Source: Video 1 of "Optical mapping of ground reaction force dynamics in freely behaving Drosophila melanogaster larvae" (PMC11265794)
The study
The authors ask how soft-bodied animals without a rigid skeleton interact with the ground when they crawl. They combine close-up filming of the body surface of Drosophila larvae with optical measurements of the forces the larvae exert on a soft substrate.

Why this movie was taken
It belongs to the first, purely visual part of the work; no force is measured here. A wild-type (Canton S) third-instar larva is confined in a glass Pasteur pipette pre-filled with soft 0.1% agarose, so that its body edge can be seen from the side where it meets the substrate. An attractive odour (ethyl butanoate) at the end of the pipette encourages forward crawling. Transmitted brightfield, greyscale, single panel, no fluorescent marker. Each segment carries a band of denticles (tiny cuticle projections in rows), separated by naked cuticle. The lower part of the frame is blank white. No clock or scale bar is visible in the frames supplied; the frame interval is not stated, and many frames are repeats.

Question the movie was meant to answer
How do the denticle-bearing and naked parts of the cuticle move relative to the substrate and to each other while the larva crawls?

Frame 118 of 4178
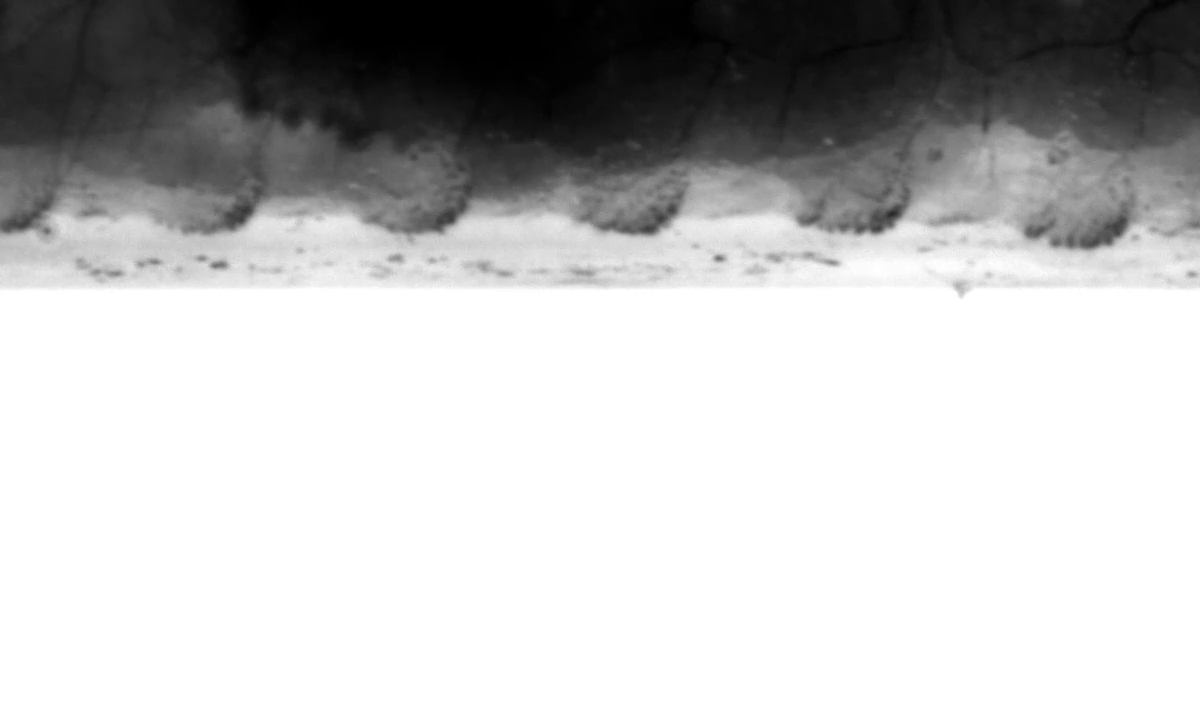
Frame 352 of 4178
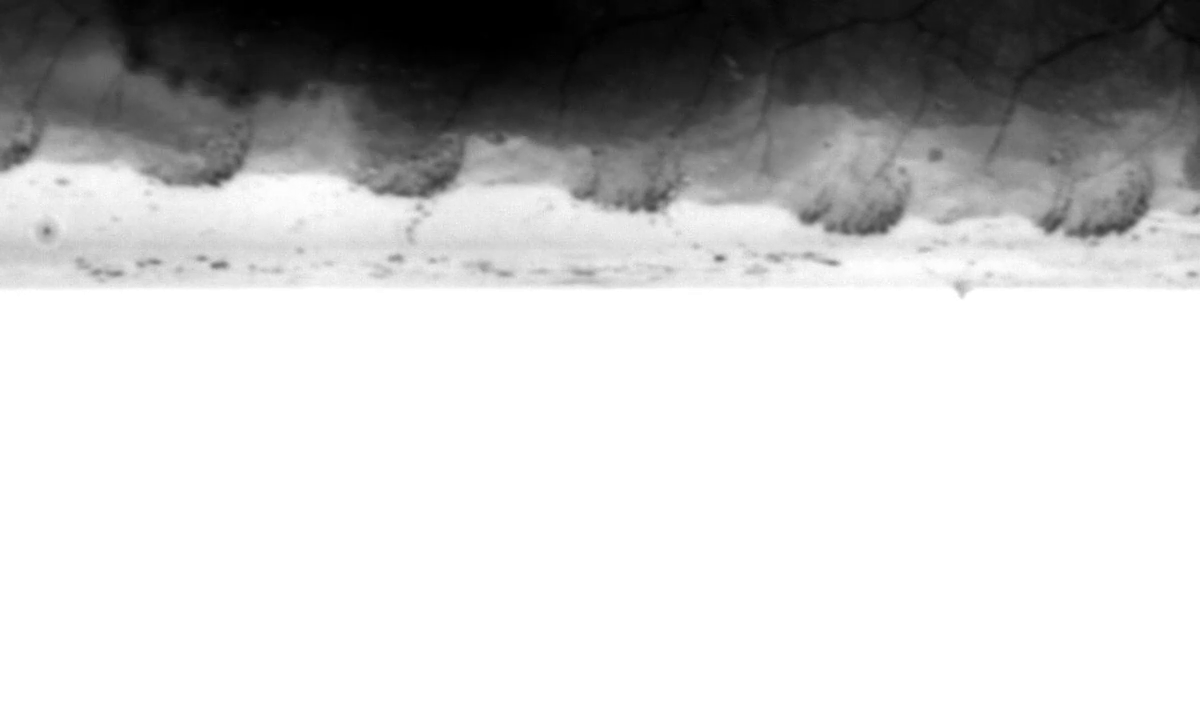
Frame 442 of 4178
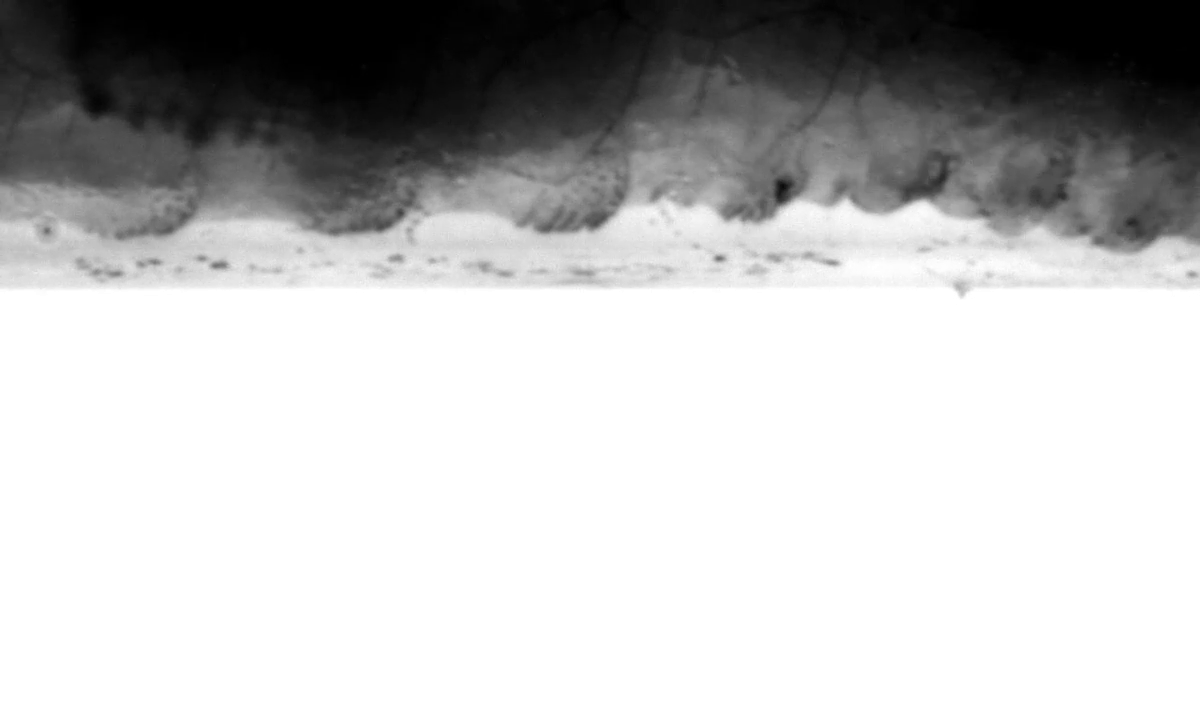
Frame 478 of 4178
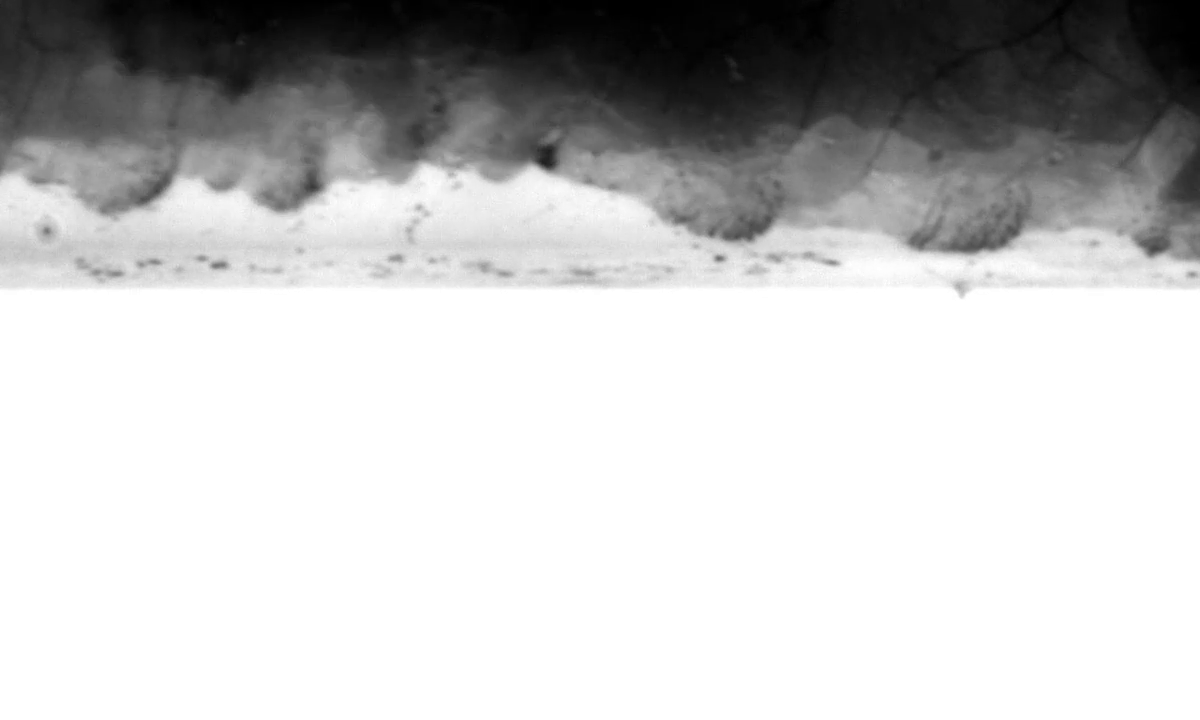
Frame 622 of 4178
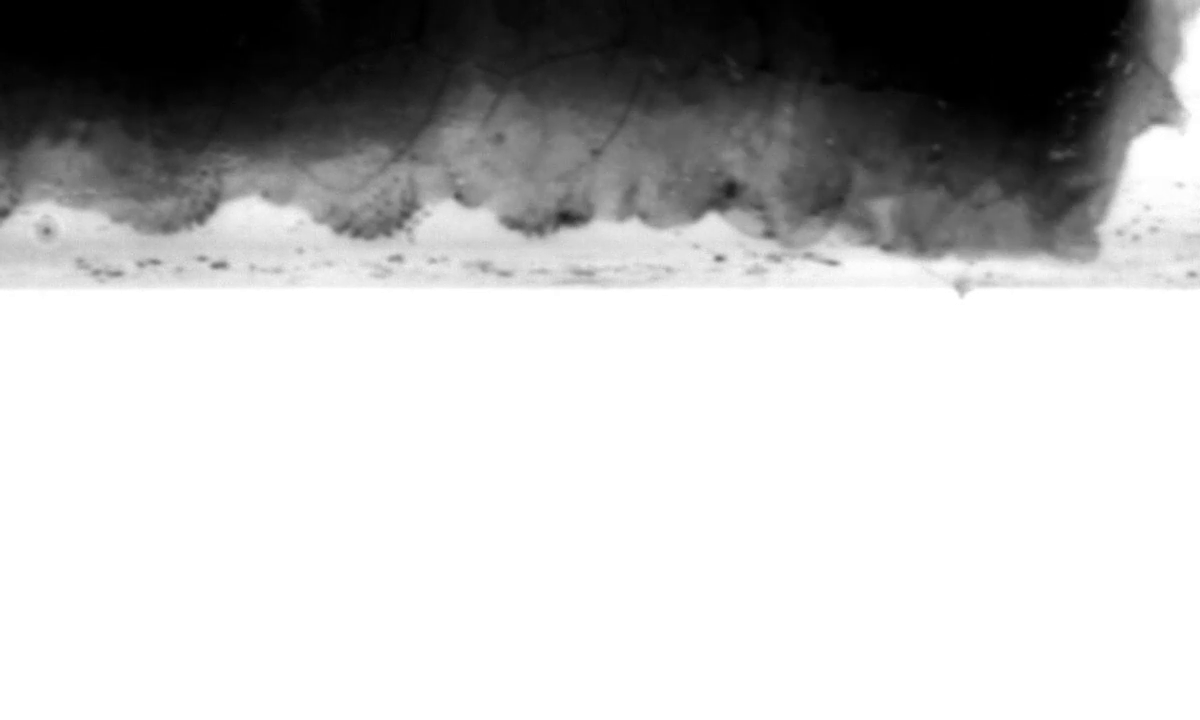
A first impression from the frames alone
The planted row slides tailward before every wave, and the two strides that slid most gained least. Seen: before all four waves the visible pads shift tailward together at nearly constant spacing, by about a third to two thirds of a segment (frames 118 to 233; up to 442; before 622; 697 to 757), usually before any segment in view shortens. The notes put net gain at about one segment in strides 1 and 3 and about half in 2 and 4, with the larger slides in 2 and 4. Known: denticle bands are usually treated as anchors. Inference: a push from extending head segments out of view would give such a slide, and slip before the stride would then limit step length. Four strides, alternating in gain, cannot separate a rule from chance.

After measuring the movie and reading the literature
Maggot in a tube slips backward every stride
Before each of four forward strides by one fly larva in a gel-lined glass tube, the visible row of gripping pads moved backward by about a fifth to three quarters of a segment, and the two strides that moved back furthest gained about half as much ground.

Three tests this finding needs could not be run. The head is never in view, so a push from the front is untested. No visible marker is known to lie in the gel, so slip of cuticle over gel cannot be told from gel carried along. And one larva taking four strides cannot show that slide size predicts step length.

What is seen is clear. A crawling larva is usually pictured as leaving its denticle pads planted while a wave carries one segment after another forward. Here, before 4 of 4 waves, the visible row moves tailward, by 0.45, 0.62, 0.22 and 0.77 of a segment, against 2-8 px of drift in quiet periods. Debris fixed in the frame stays within a pixel. The pads start nearly together, and in the one stride where the tail margin is visible at onset, it goes backward too. Slides begin near frames 160, 388, 563 and 713. Spacing is only roughly constant: in strides 2 and 3 the tailmost pad moved least.

The second statement also holds as description. Strides 2 and 4 slid most and gained 0.57 and 0.47 segment; strides 1 and 3 gained 1.01 and 0.96. Part of this is arithmetic, because gain is swing minus slide. What is informative is that swing varied little (9%) and was unrelated to slide (r = -0.16), so the lost ground was not made up. Against a simple rule, strides 1 and 3 tied in gain although one slid twice as far; the correlation (-0.91, p = 0.09) is not firm, and the two-against-two split arises by chance one time in six. Edge pads were left out, and some tracks disagree between depths.

Weak anchorage in a soft gel-lined tube is the likeliest reason. On flat agarose the one larva testable kept its stance bands still through about three waves, in line with Fig 2c, but age, gel and confinement all differ. Head extension is a plausible load, yet the timing fits slides 2 and 3 and not slide 4. Tail contraction pulling the front back is weakened by stride 4, not excluded in strides 2 and 3.

The searched text and Figs 1 and 2 do not report the slide. The nearest paper, Guo et al., already describes backward tail loosening each stride in a lubricated tube, absent on rough dishes; there, displacement rose through longer contraction, with looseness length generally unaltered. What remains new is the pad-level view of the row giving way nearly together after a pause. This is a new case of a known kind, mainly a caution for treating stance in this pipette assay as fixed.

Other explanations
1. Camera, stage or replay artefact: fixed debris stays within a pixel and both speed copies agree. 0.03. A pipette moving against dirt on the optics would look the same; the debris location is unknown, but it would have to move in step with the larva's cycle four times. 0.04.
2. Soft gel sheared or moved with the larva instead of slip at the cuticle. Debris stays still beneath passing pads, but may sit on the glass. Not excluded; 0.35.
3. Reaction to tail contraction pulling the front back. Against: pads start together, and in stride 4 the tail margin moves back first. For: the tailmost pad moved least in strides 2 and 3. 0.2.
4. Delayed tail loosening or recoil after contraction, as in Guo 2023. A still interval of about 180-265 slow frames separates the previous wave's exit from slide onset, against immediate recoil. 0.2.
5. Voluntary backward wave: no anterior-to-posterior sequence of shortening seen in view. 0.05.
6. Body pitch or roll: the edge rises and sinks during slides, but does not explain axial shifts of over 100 px with the tail. 0.05.
These are not mutually exclusive.

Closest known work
Nearest: PMC9958210 (Guo et al. 2023; passages opened). In a lubricant-filled tube, larval tails contract forward (S0 to S1) and then loosen backward (S2), so displacement is contraction minus looseness; on rough dishes looseness is absent. Same: backward loss each stride in a tube, the same subtraction, absence on a gripping surface. Different: only tail spiracles tracked; tube deliberately lubricated. Also, across their trials looseness length was generally unaltered and displacement rose with longer contraction, whereas here slide varied more than swing. Left as new: pad-level view of the abdominal row moving back nearly together, after a still interval, in 4 strides of one larva.
PMC9199175 (Sun et al. 2022; passages opened): crawling model with backward friction 10x forward; speed did not change when friction was symmetric. No backward stance slide in the passages read.
PMC13006524 (2026; passages opened): larvae squeezing into a cleft, force measured; no stance slip in the passages read.
PMC6636753 (abstract opening only): crawling mechanics with sliding friction.

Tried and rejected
- Moving specks near the tail first looked like gel markers; most proved to be pad tips or cuticle, so they are not used.
- Debris as a slip-versus-shear test: static, but its depth is unknown, so it gives a fixed frame only.
- Strip phase correlation gave two outliers (75, -99 px) when pads covered the strip; medians used.
- Video 2's automated tail-dot trace shows a 25 px backward step where the tailmost dot enters the frame; treated as a labelling change because the raw kymograph shows no such step.
- Flow run timed out and was redone in parts; first Video 2 and 3 scripts ran out of memory, redone in a check.
- Video 3 kymograph too diffuse: counted as not testable.

